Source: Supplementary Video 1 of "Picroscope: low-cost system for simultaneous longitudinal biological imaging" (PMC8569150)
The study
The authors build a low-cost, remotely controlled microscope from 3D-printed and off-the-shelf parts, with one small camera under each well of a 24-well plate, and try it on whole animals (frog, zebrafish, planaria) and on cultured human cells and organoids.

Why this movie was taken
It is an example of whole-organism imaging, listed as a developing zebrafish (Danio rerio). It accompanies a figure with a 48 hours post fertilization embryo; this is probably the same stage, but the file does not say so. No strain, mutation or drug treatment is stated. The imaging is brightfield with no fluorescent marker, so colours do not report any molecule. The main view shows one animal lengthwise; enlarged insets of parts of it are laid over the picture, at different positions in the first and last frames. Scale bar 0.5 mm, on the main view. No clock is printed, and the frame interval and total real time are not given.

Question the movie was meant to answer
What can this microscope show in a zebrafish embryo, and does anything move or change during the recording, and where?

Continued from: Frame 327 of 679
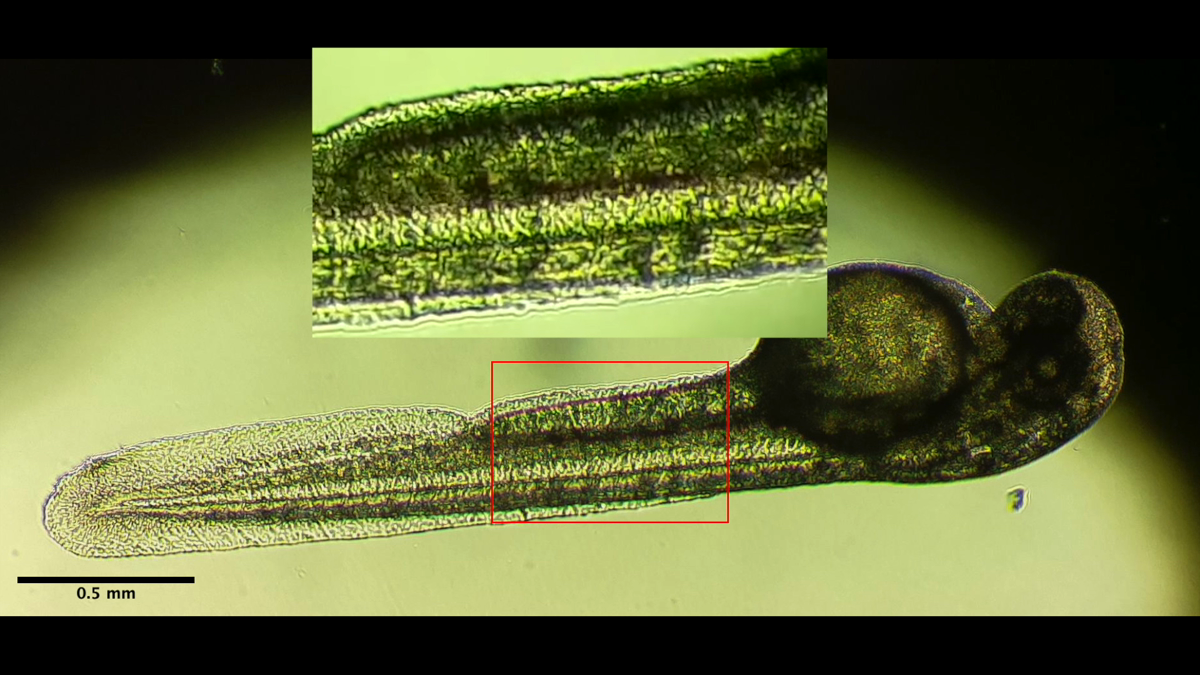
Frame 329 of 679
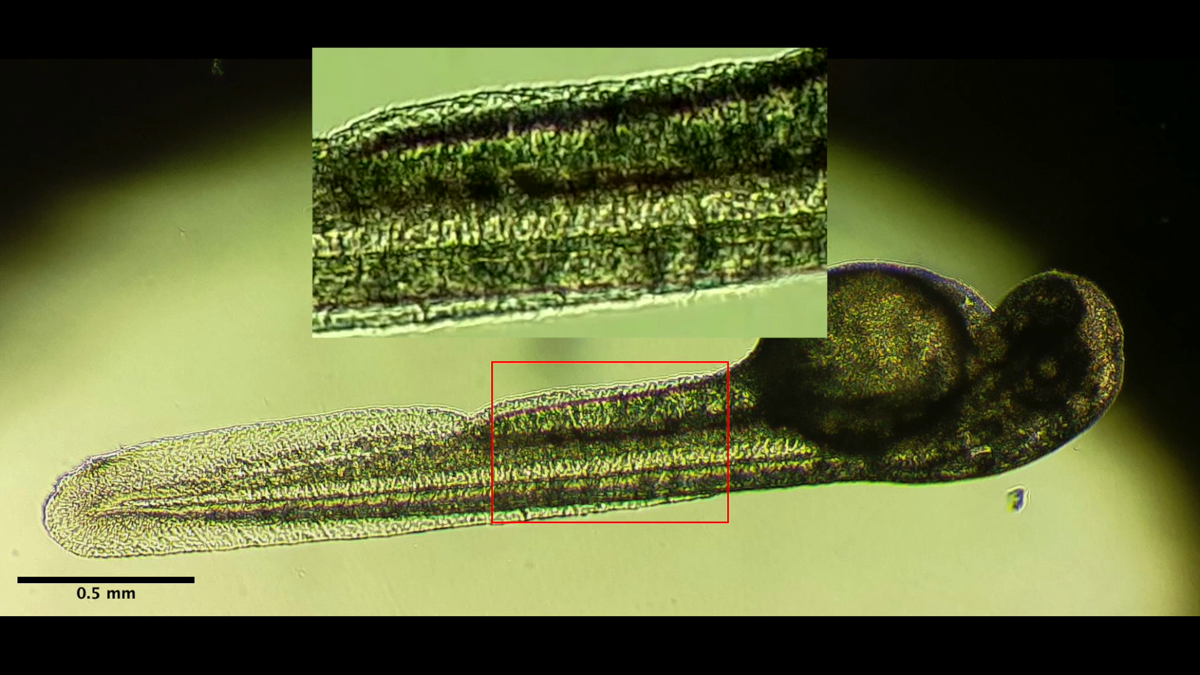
The trunk still shows no muscle contraction. The back-side fin-fold kink and the belly margin shift together by no more than about 20 micrometres, and the axis neither bends nor shortens, so a small frame shift is likelier than a twitch.

At once, the dark line along the yolk extension and the notochord's cross-bars sharpen together, while both fin-fold margins brighten. Tissue cannot reorganise that fast at several depths. This abrupt return after gradual fading resembles the tail sequence, fitting a restarted clip. The line's earlier fading was therefore not yolk use.

Between yolk extension and notochord, the small spot becomes a pair of compact dark patches, each roughly 40 micrometres long. Their size and position make melanophores more plausible, although thick overlapping tissue could look similar. Pigment granules spreading inside them would not explain the simultaneous change elsewhere. Blood flow cannot be read across this one step, because every tissue jumps together, but it was plain in the vessels beside these patches just before.

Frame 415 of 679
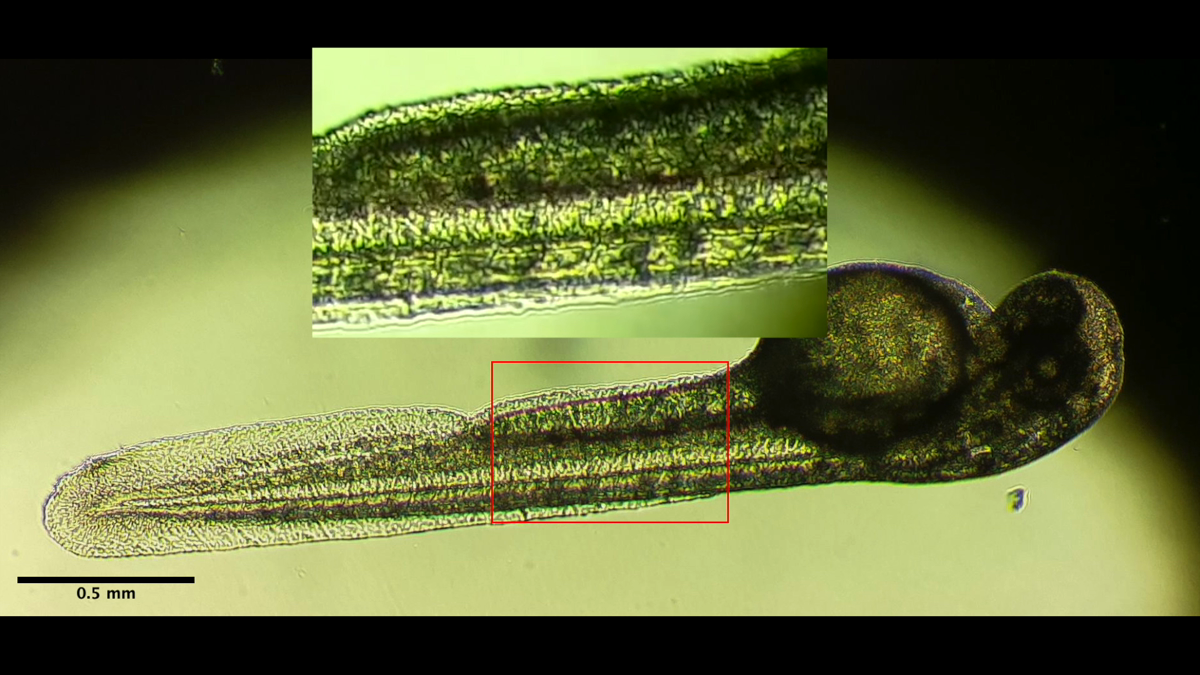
Blood continues to run along the trunk between notochord and yolk extension, where the texture changes nearly four times more than in the back muscle. The muscle itself makes no visible contraction: the back and belly outlines keep their taper, and the two dark patches on the back side of the notochord keep their spacing.

The rest of the tissue sequence recurs. Lengthwise streaks, probably muscle fibres, gradually emerge on the back side as the yolk-extension line fades. The notochord's cross-bars then dissolve into mottling while the water beside the back turns almost black, and they partly return as it brightens. The lighting steps fall at the same points, about 95 frames after those of the first pass, so this is probably the same clip again, although its frames are not exact copies of those compared from the first pass. Neither pass shows fibres growing or yolk being consumed.

Of the compact pair beside the vessels, the spot nearer the vent stays the more distinct, while its partner blurs into the dark line behind it. Neither flickers with the passing blood. Both remain candidate melanophores, with part of their darkness due to refraction or focus.

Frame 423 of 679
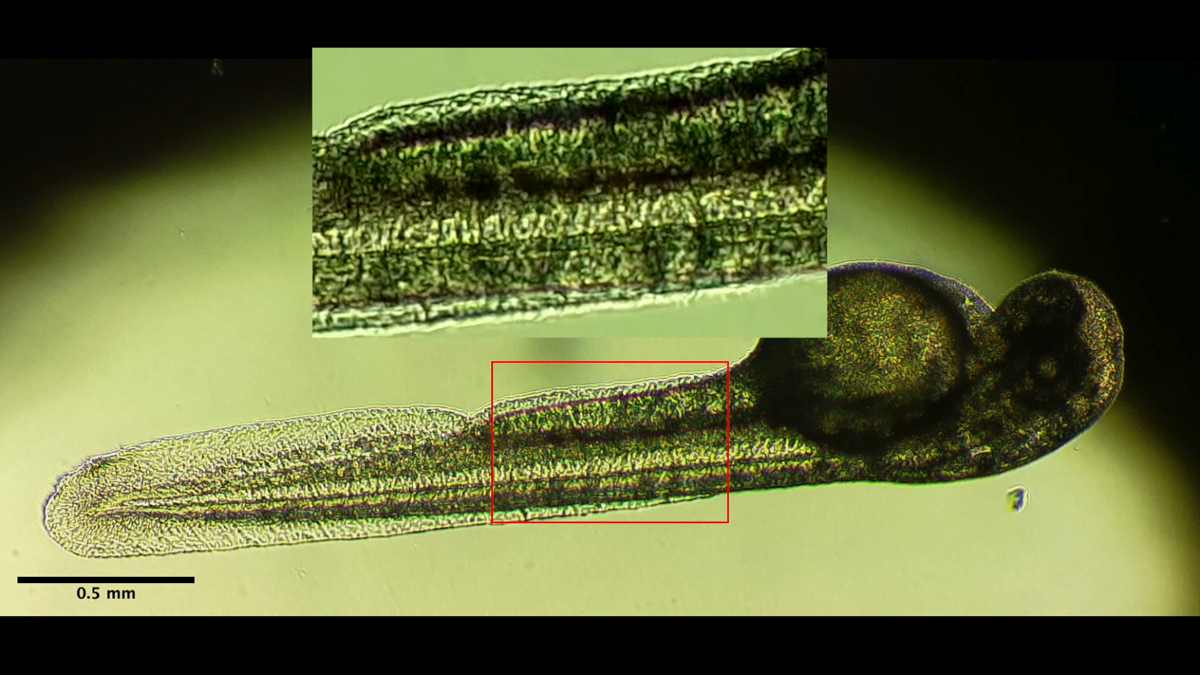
The trunk muscle again shows no contraction. The two dark patches on the back side of the notochord grow fainter but keep their spacing, and the body margins shift by no more than about 15 micrometres without bending. Until the final jump, blood keeps moving along the vessels between notochord and yolk extension, where texture changes about four times more than in muscle.

The yolk-extension line then reappears abruptly, while the notochord's short cross-bars give way to a finer, paler texture and the streaks over the back muscle break up. Yolk, notochord and muscle could not all reorganise so quickly. This frame is an exact copy of frame 233, where the trunk view began, so the clip has restarted and the passes show the same moments of a trunk with still muscle and moving blood.

Between yolk extension and notochord, the fainter partner of the compact pair darkens again. It was therefore probably out of focus rather than lost, and both remain candidate melanophores, though a replay would return refraction too.

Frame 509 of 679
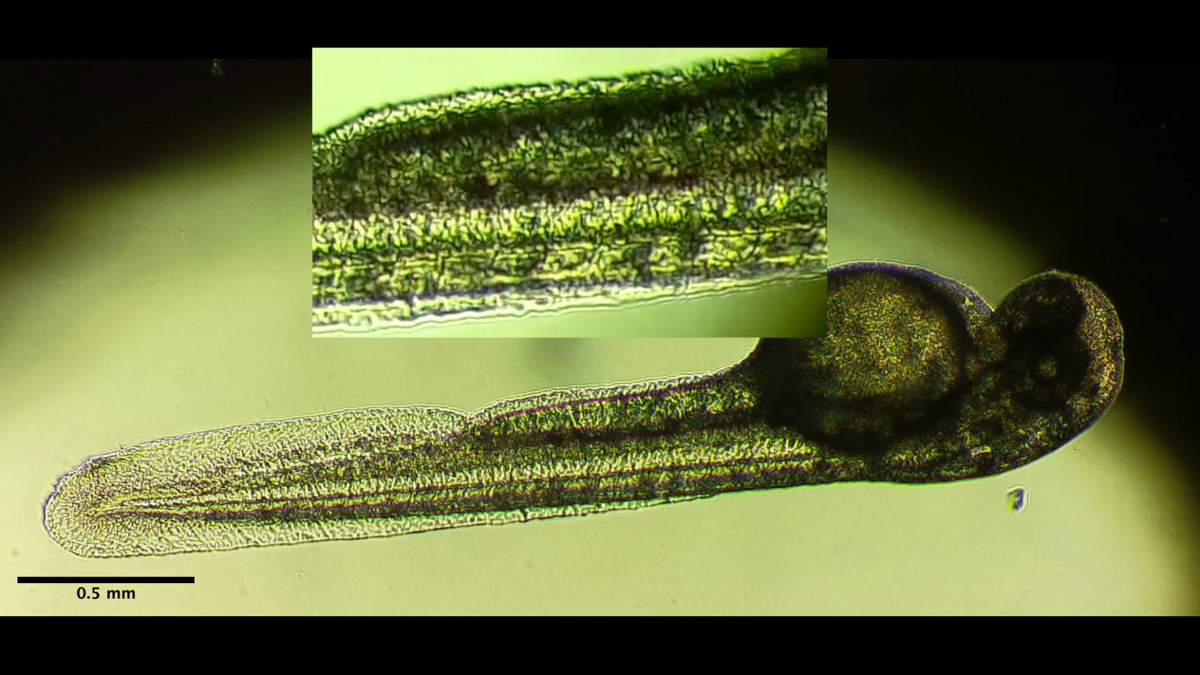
Blood again streams along the line of vessels between notochord and yolk extension, and the trunk muscle makes no visible contraction: the belly and back outlines stay straight, and the two dark patches on the back side of the notochord keep their spacing. This third pass repeats the first one exactly, so it confirms those observations without adding new ones.

Early on the tissue looks almost unchanged. Lengthwise streaks then sharpen in the back muscle, the yolk-extension line fades, and the notochord's cross-bars dissolve into mottling as the water beside the back blackens; the bars partly return as it brightens.

Where the streaks are clearest, several appear to break at the dark patches. In other zebrafish, fibres of this age span one segment and anchor at its boundaries, so this modestly favours segment boundaries over melanophores, although texture alone cannot settle it. Between yolk extension and notochord, the spot nearer the vent again stands out longer than its partner. Both lie beside the flowing blood and do not change with it.

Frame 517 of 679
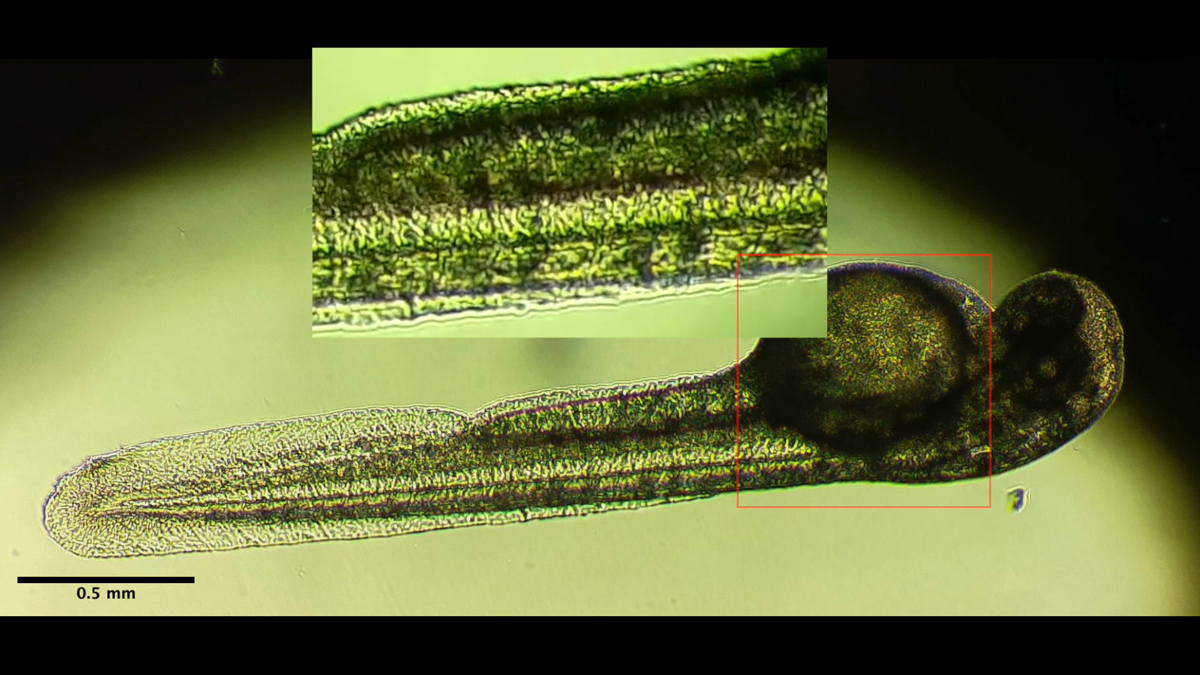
The trunk muscle ends this third pass without a visible contraction, while blood still moves along the vessels between notochord and yolk extension, where texture changes about three times more than in muscle. The two dark patches on the back side of the notochord keep their spacing, and the belly and back margins do not bend. The lengthwise streaks between those patches shorten and break up as the dark water beside the back brightens. The notochord's cross-bars stay partly visible, and the spot nearer the vent remains. These frames copy the end of the first pass exactly, so this is replayed footage rather than new tissue behaviour.

The marker now surrounds the yolk ball, the adjoining front trunk and the edge of the cleft toward the head, although the enlargement still shows the hind trunk. That region takes in the yolk's bounding layers and perhaps the rear of the pericardial cavity, where a heartbeat might tug on neighbouring tissue. The flow in trunk and tail implies a pumping heart, but no beat has been seen directly yet.

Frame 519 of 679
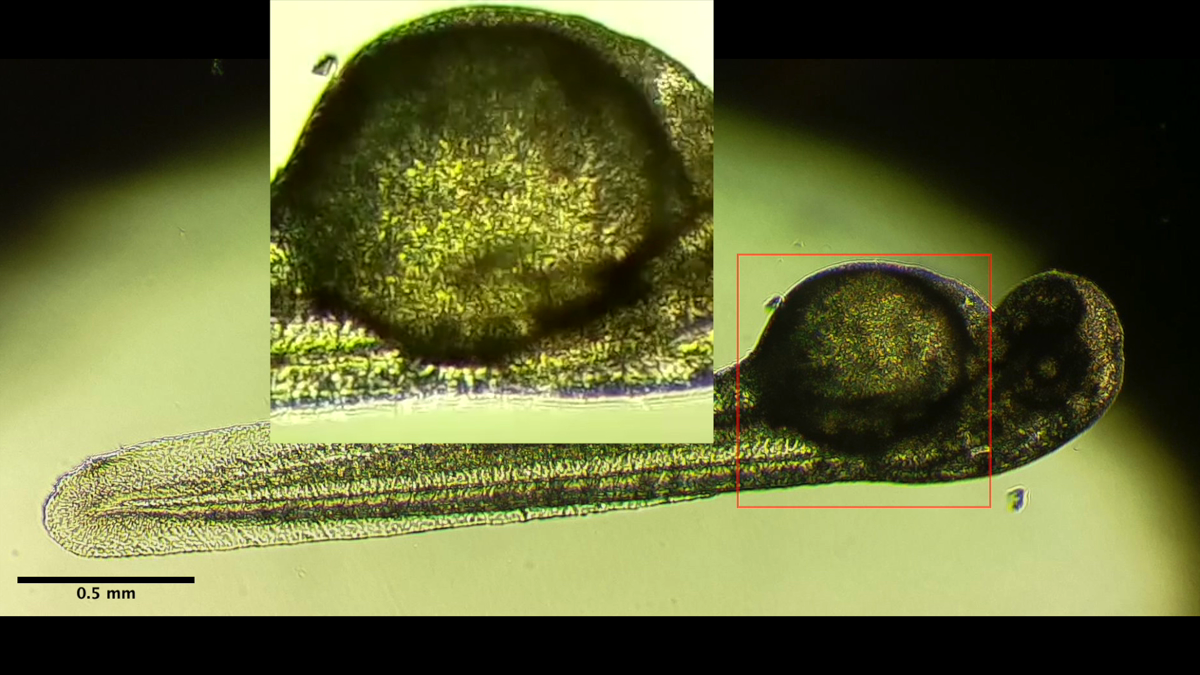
The embryo does not change posture here. The enlargement has switched from the hind trunk to the yolk ball, so the new appearance is a different region rather than growth.

The yolk ball, about 0.6 mm long, is still large, so the embryo retains much of its maternal food. In other zebrafish it is a single cell-like store, wrapped by the yolk syncytial layer, which digests and exports nutrients, and covered by skin. Its dark rim and brighter centre probably come from light bending through a thick, curved body rather than from pigment. The fine mottling resembles that over the trunk, so it cannot be taken as individual yolk granules.

A paler strip of tissue borders the yolk on the head side, probably at the rear of the pericardial cavity. At this age in other embryos, the common cardinal veins carry blood across the neighbouring yolk surface to the heart. This first view gives anatomy only; a heartbeat should tug locally and rhythmically there.

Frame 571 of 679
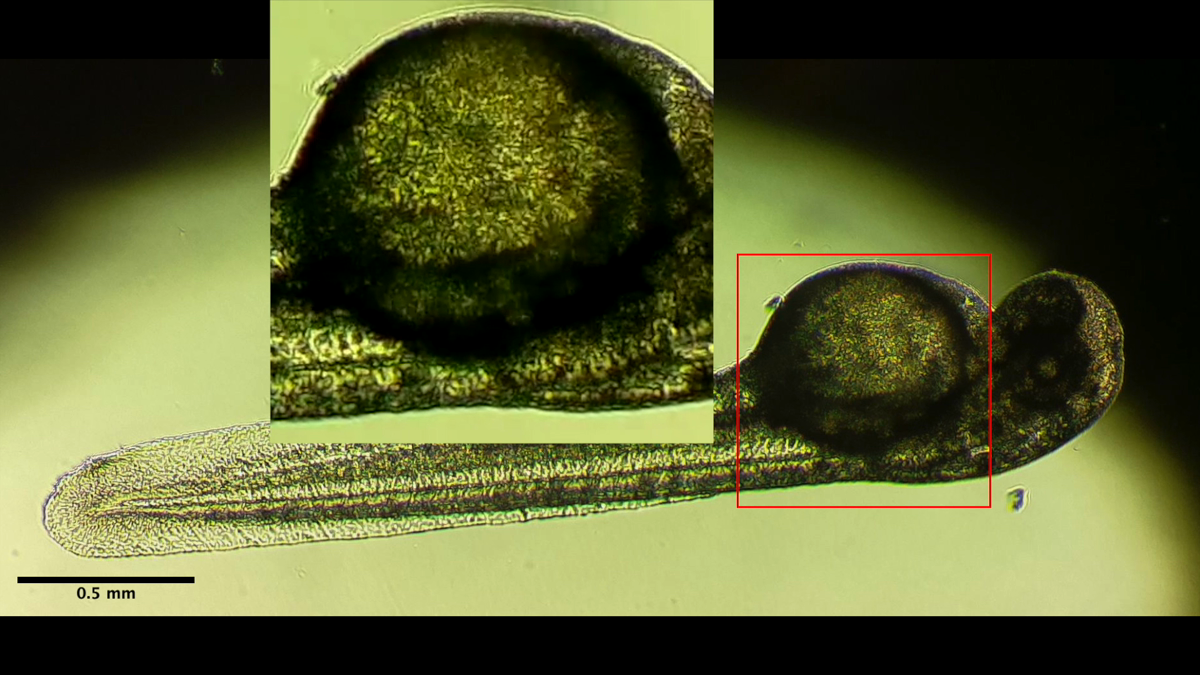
The heart is beating. In the pale tissue between yolk and head, toward the belly, the light pattern changes at every step and returns to a similar state about every 12 to 13 frames, near frames 534, 546, 560 and 571. Muscle, skin margin and yolk share no such rhythm, so a change of focus or lighting cannot explain it. The place fits the heart in its pericardial cavity; chambers and phases cannot be told apart. Other embryos at 52 hours beat about 125 times a minute [PMC2664803]; if this heart does too, the clip runs close to real time and lasts about two seconds.

The yolk does not visibly shrink or contract. Its outer curve keeps its size while the bright centre narrows and the dark rim thickens, fastest in the first ten or so frames. The back margin turns from dark to bright and debris blurs at the same time, so this is a focus or lighting change through a dense, curved store.

A dark, uneven band now separates the main yolk from a dimmer strip on its trunk side. It may mark the curved yolk edge beneath overlapping trunk tissue, or perhaps a pectoral fin bud or gut. The strip and yolk flicker without rhythm, possibly from blood over the yolk, but no stream can be traced.

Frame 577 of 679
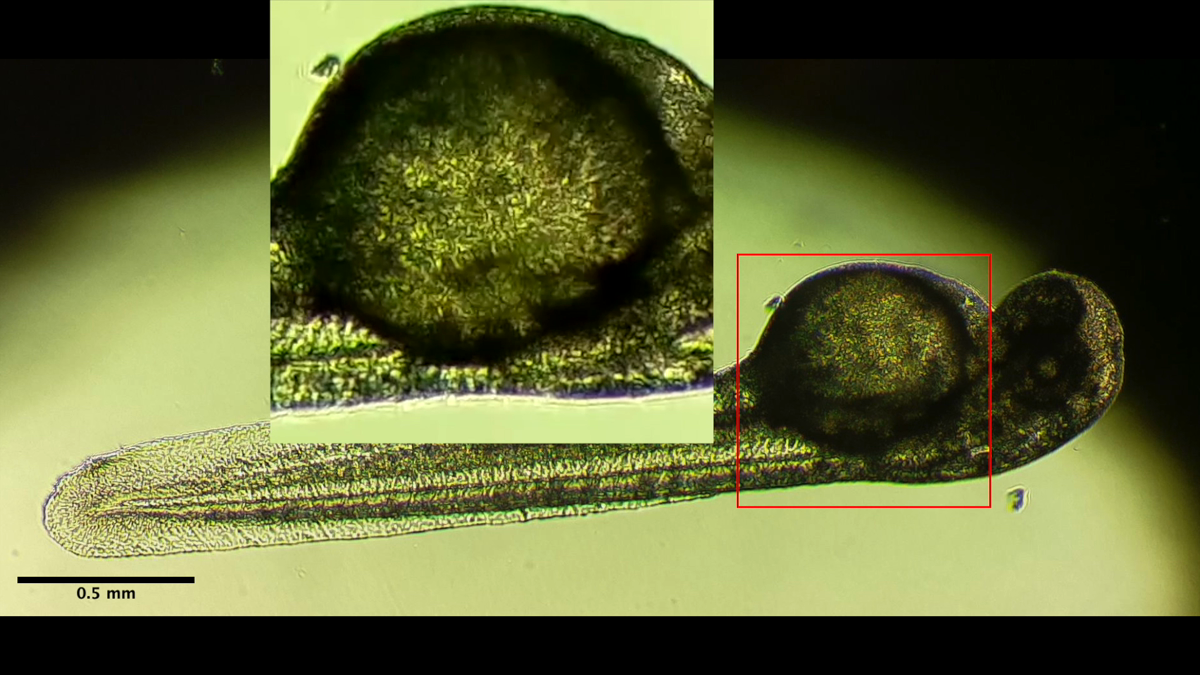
The yolk neither shrinks nor contracts here; its outer curve keeps its size. At once, the bright centre extends toward the back, the dark band crossing the yolk largely clears, and the paler strip toward the head brightens. Over the next few frames the yolk dims gradually again. Yolk digestion could not refill the store so suddenly, and the back margin changes at the same moment. The new frames are exact copies of the first frames of the yolk view, 54 frames earlier, so the clip has restarted.

Most of the dark band was probably shading or refraction in the curved yolk, which weakens the case for a fin bud or gut tissue. A dark wedge remains at the back edge nearer the head, where overlapping tissue is still plausible.

The heart region beside the yolk changes again in the frames after the restart, but this interval is shorter than one beat and is broken by the jump, so no rhythm can be read from it. The beats seen in the first pass remain the evidence for a working heart.

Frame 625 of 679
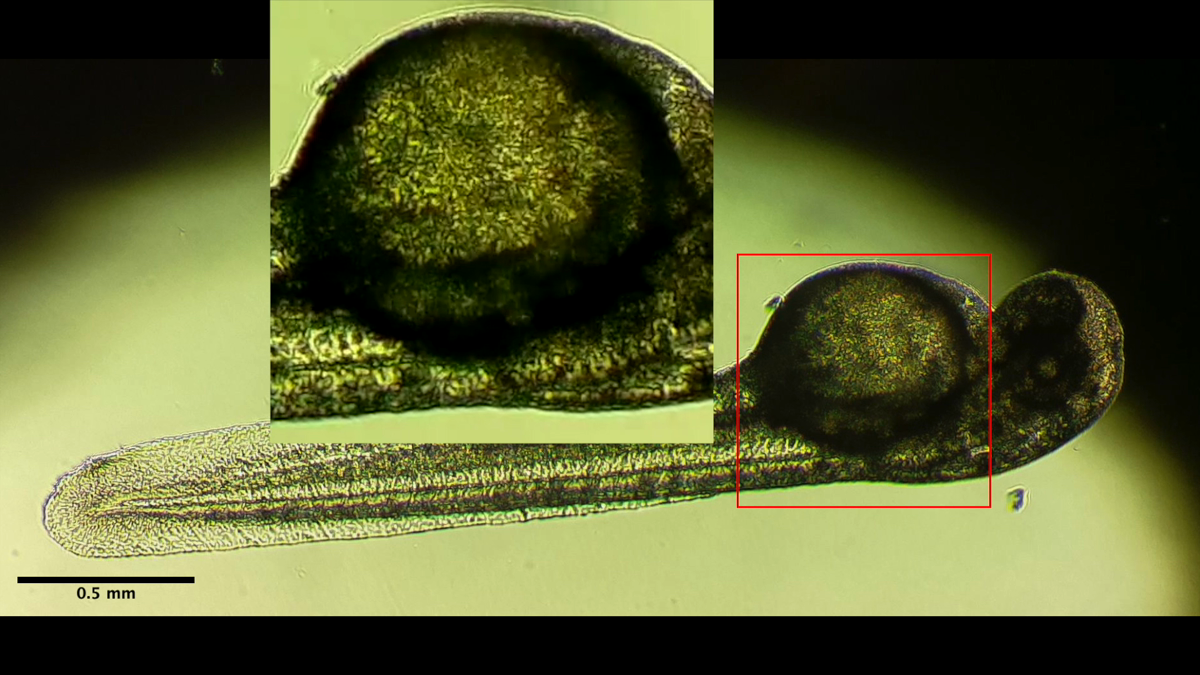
The heart region beside the yolk beats through this second pass, its pattern recurring near frames 588, 600, 614 and 625, again about every 12 to 13 frames. Because the pass copies the first exactly, these are the same few beats shown again and say nothing about how steady the rhythm is over longer times.

The yolk neither shrinks nor contracts; its outer curve keeps its size while the light passing through it is redistributed. The bright centre shifts toward the belly, and the dark band between it and the dim trunk-side strip returns quickly at first, then deepens slowly. The debris beside the yolk blurs into fringed outlines as the back margin turns from dark to bright. Because debris cannot share a change in the yolk cell, refocusing or altered lighting is favoured over yolk digestion.

The band comes back in the same place only because the footage does, so its return is no new evidence for a fixed feature. It may be the curved yolk edge beneath overlapping trunk tissue, showing at some focal depths; a fin bud or gut remains unproven. The yolk surface flickers without rhythm, and no blood stream can be traced over it.

